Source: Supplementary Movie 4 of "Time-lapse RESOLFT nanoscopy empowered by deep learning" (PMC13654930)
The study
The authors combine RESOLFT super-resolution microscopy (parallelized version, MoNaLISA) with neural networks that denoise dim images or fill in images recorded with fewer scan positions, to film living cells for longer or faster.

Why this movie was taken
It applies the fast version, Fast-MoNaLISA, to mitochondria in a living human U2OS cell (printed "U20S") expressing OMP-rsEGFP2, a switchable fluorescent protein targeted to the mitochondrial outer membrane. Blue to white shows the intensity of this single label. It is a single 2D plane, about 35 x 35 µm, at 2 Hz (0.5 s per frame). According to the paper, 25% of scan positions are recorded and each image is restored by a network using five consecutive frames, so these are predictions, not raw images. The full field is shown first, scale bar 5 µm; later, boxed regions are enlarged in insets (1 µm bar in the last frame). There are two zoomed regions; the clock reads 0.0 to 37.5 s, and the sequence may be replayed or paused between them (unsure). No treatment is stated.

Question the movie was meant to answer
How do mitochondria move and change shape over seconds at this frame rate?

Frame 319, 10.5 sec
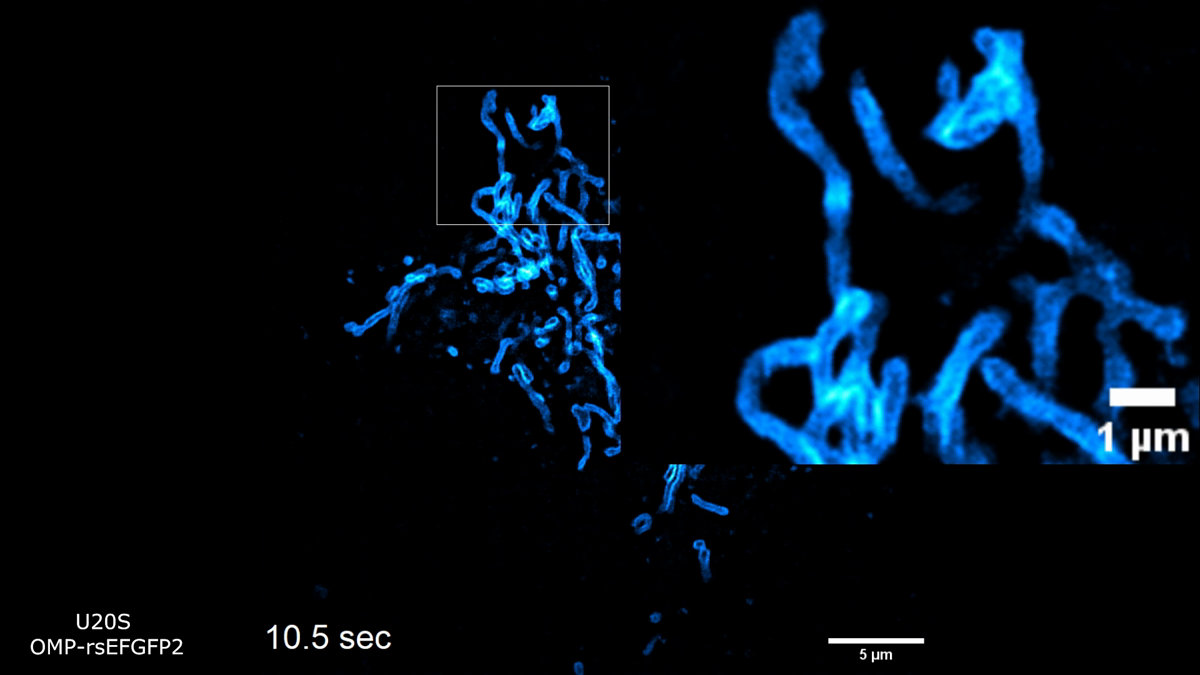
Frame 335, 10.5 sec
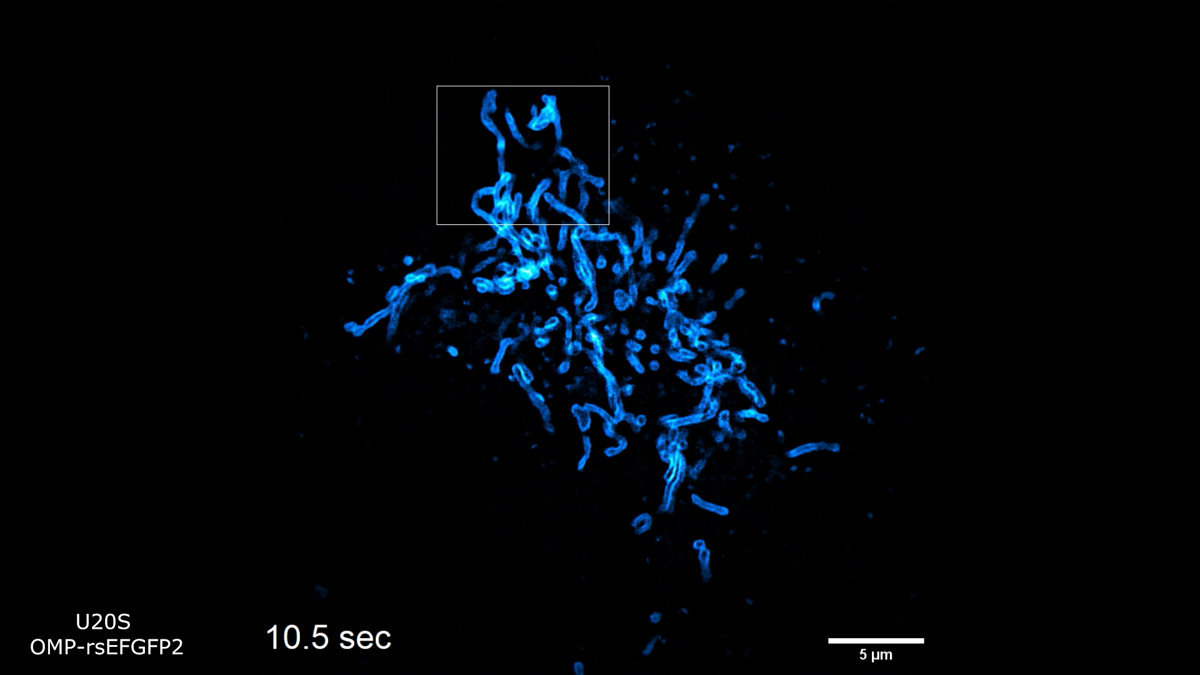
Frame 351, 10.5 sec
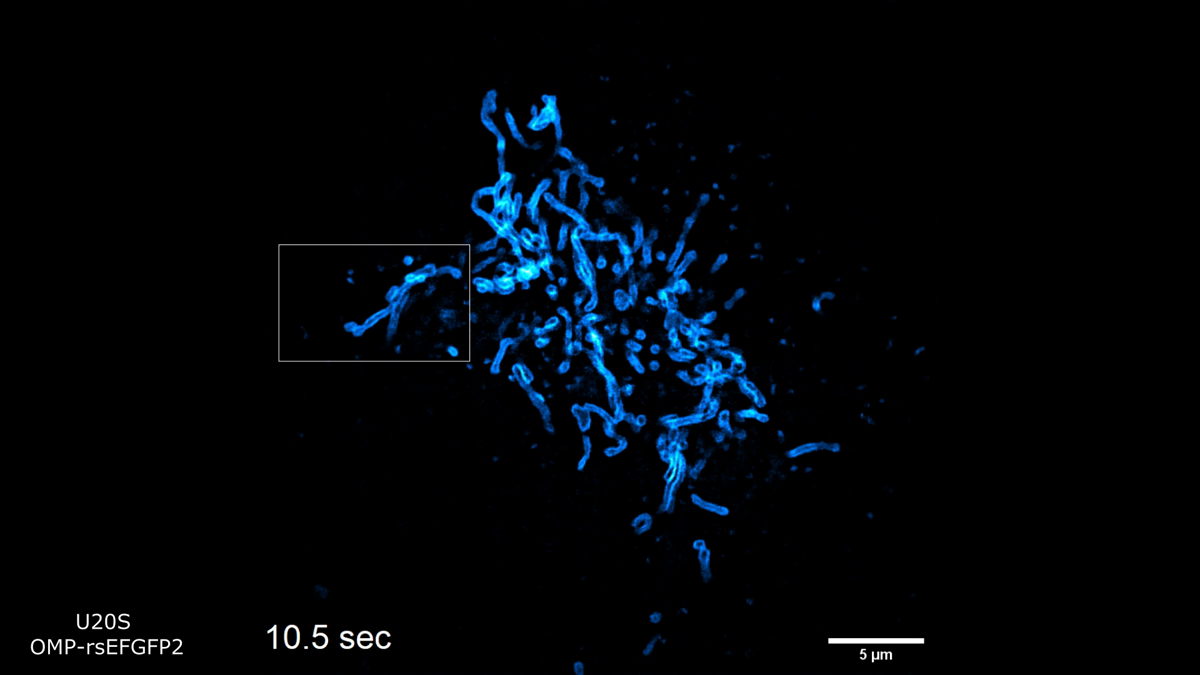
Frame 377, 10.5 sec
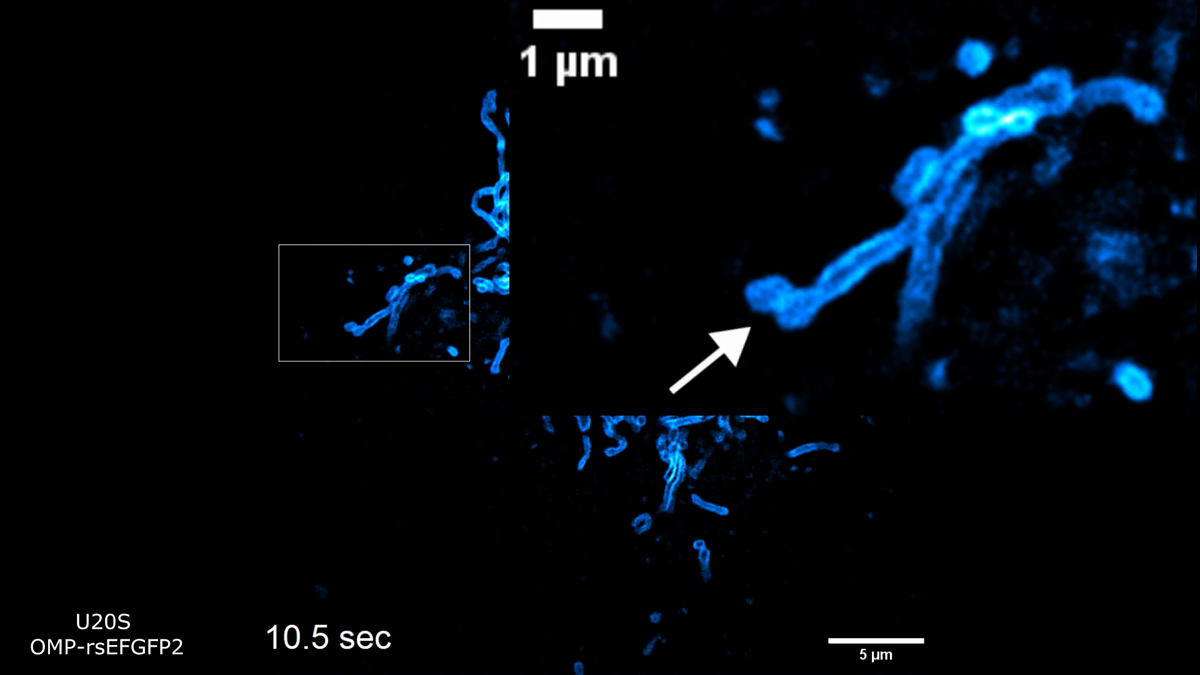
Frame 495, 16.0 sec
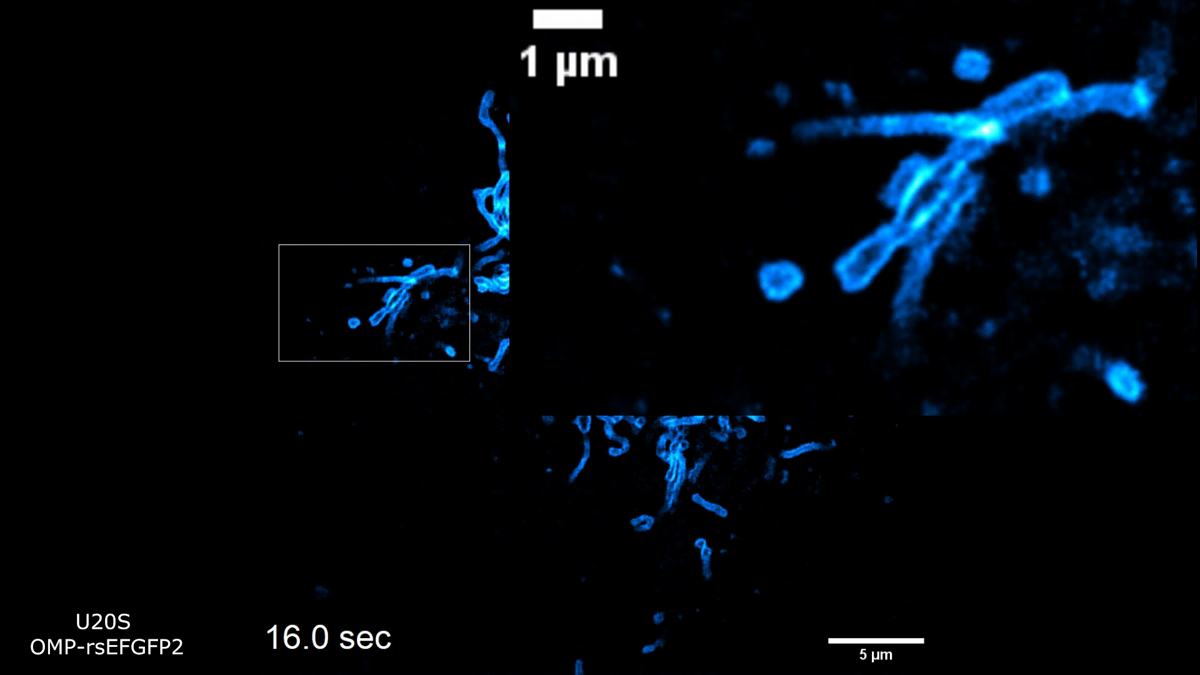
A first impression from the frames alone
The tubule launches about one second before the neighbouring tip divides. Seen: the figure-eight mitochondrion sends out its tubule just after 13.0 s. The bend at the notch on the adjacent parent straightens by 14.0 s, and the lobe is free by 15.0 s. Both mitochondria run through or near the same crossing. Inference: the pull that launched one may have tugged the bundle and tensioned the other's neck, so a motor event on one organelle could promote division of its neighbour. The parent, not the daughter, then moved inward, which fits tension directed toward the crossing and a daughter that was anchored. Coincidence is quite possible with one event.

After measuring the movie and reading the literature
Mitochondrial tip splits as its neighbour extends
In one cell, one mitochondrial tip broke off 1 to 1.5 seconds after a thin tube shot out of a bright spot in the same bundle; the dividing tip began pulling back in the same half-second step as the tube began, so the film does not show that one caused the other.

What can be counted is one launch and one break, in one bundle of one cell. The tests that would show cause (repeats, motor or DRP1 labels, 3D position, pulling a tubule) cannot be run on these films, and the one mechanical test that could be run did not favour a pull.

The sequence is real. A bright figure-eight mitochondrion sits quietly from 0 to 12.5 s. Its edge advances between 12.5 and 13.0 s and a thin tubule is distinct at 13.5 s. The bridge to the end lobe of the adjacent mitochondrion weakens at 14.0 s, is faint at 14.5 s and gone at 15.0 s. The two parts stay separate to the end.

If the launch tugged the bundle, the crossing should move along the pull and the notch should follow. The crossing stays put or shifts slightly toward the notch, the opposite way. The notch retreats 148 nm by 13.0 s in the enlarged view, in the same step as the first edge advance. A longer baseline weakens any claim that it moved first: the crossing-notch distance leaves its earlier range only at 14.0 s, although the 13.0 s step slightly exceeds all 24 earlier ones. Each image also draws on two frames either side, so order within a second is not readable.

The lobe was not anchored before the break. It moved inward with its parent, then stopped when the bridge failed while the parent continued. That suggests a loaded neck; tension was not measured. The bend and lobe were there from the start and a crude neck measure narrows before the launch. The bend angle did not change.

Two facts speak against pure coincidence. The only launch falls within 1.5 s of the only break. And a similar, slower retreat at 0-3.5 s happened without a launch and without a break. I therefore put independence at about half, a shared local event at 28%, and the tug at 15%.

The paper displays these events but, in the text and figures read, does not connect them. Force-induced fission is known from external pressure (PMC5679753) and from pulling on the mitochondrion that divides (PMC10998583). A neighbour's launch as the trigger was not found in print, and this single event does not establish it.

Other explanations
1. The launch tugs the bundle and tensions the neighbour's neck (first reader): about 15%. For: launch precedes break by 1-1.5 s; retreat leaves its earlier range only at 14.0 s; no earlier launch, no earlier break. Against: the crossing moves toward the notch or not at all; notch motion begins in the same step as the edge advance; the tubule extends leftward, which should not draw the parent up and right.

2. Shared cause (microtubule, ER, actin or flow): about 28%, counted in the best explanation. For: simultaneous onset; the ring moves about 60 nm at 13.0 s. Against: no marker; parts move in different directions.

3. Reverse coupling, parent retraction sets off the tubule: about 5%. For: onsets coincide. Against: an earlier retreat of similar size, though slower, gave no launch.

4. Network or display artefact: about 2% for the break, which lasts to 37.5 s. Order finer than about 1 s is not trustworthy, because each frame uses two neighbours on each side.

5. Figure-eight and parent may be one mitochondrion, or lie at different heights: open, as one label in one plane cannot tell.

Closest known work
Nearest opened: PMC5679753 (passages). Same: mechanical force on a mitochondrion leads to fission. Differs: force from bacteria, AFM or surfaces; fission in one to five minutes in 60% of visibly constricting collisions (n = 23), against 4% of unstimulated mitochondria in five minutes.

PMC10998583 (passages). Same: motor pulling and fission, also in U2OS. Differs: the pulled mitochondrion itself divides (tail-autotomy), not a neighbour.

PMC7478960 (passages). Same: thin tubules drawn out by KIF5B. Differs: no link to a neighbour's fission in the passages read.

PMC9626967 (review, passages): keyword reading gave nothing on neighbours pulling.

PMC13486221 and PMC8429648 (abstract openings only): peripheral fission and ER-lysosome help at division.

Left as new if true: a neighbouring mitochondrion's launch helping a division within about 1 s. Eight searches of open titles and abstracts returned no such report.

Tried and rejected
My first reading, that notch retreat clearly preceded the launch, was dropped: inset tracking suggested it, but the 0-12.0 s baseline puts the 13.0 s position inside earlier variation. Shaft-mid tracking: motion along a smooth tube is not determined. Timepoint detection in a check found 7 changes and was discarded. Automated tubule reach over the whole movie mixed connected objects and arrows. Bend-script rows at 14.5 s (mask bridged) and 15.0-15.5 s (lobe separated) in a check are invalid. The raw crossing shift of about 146 nm is mostly field drift of about 90-119 nm. The crossing template may be biased by the emerging tubule.

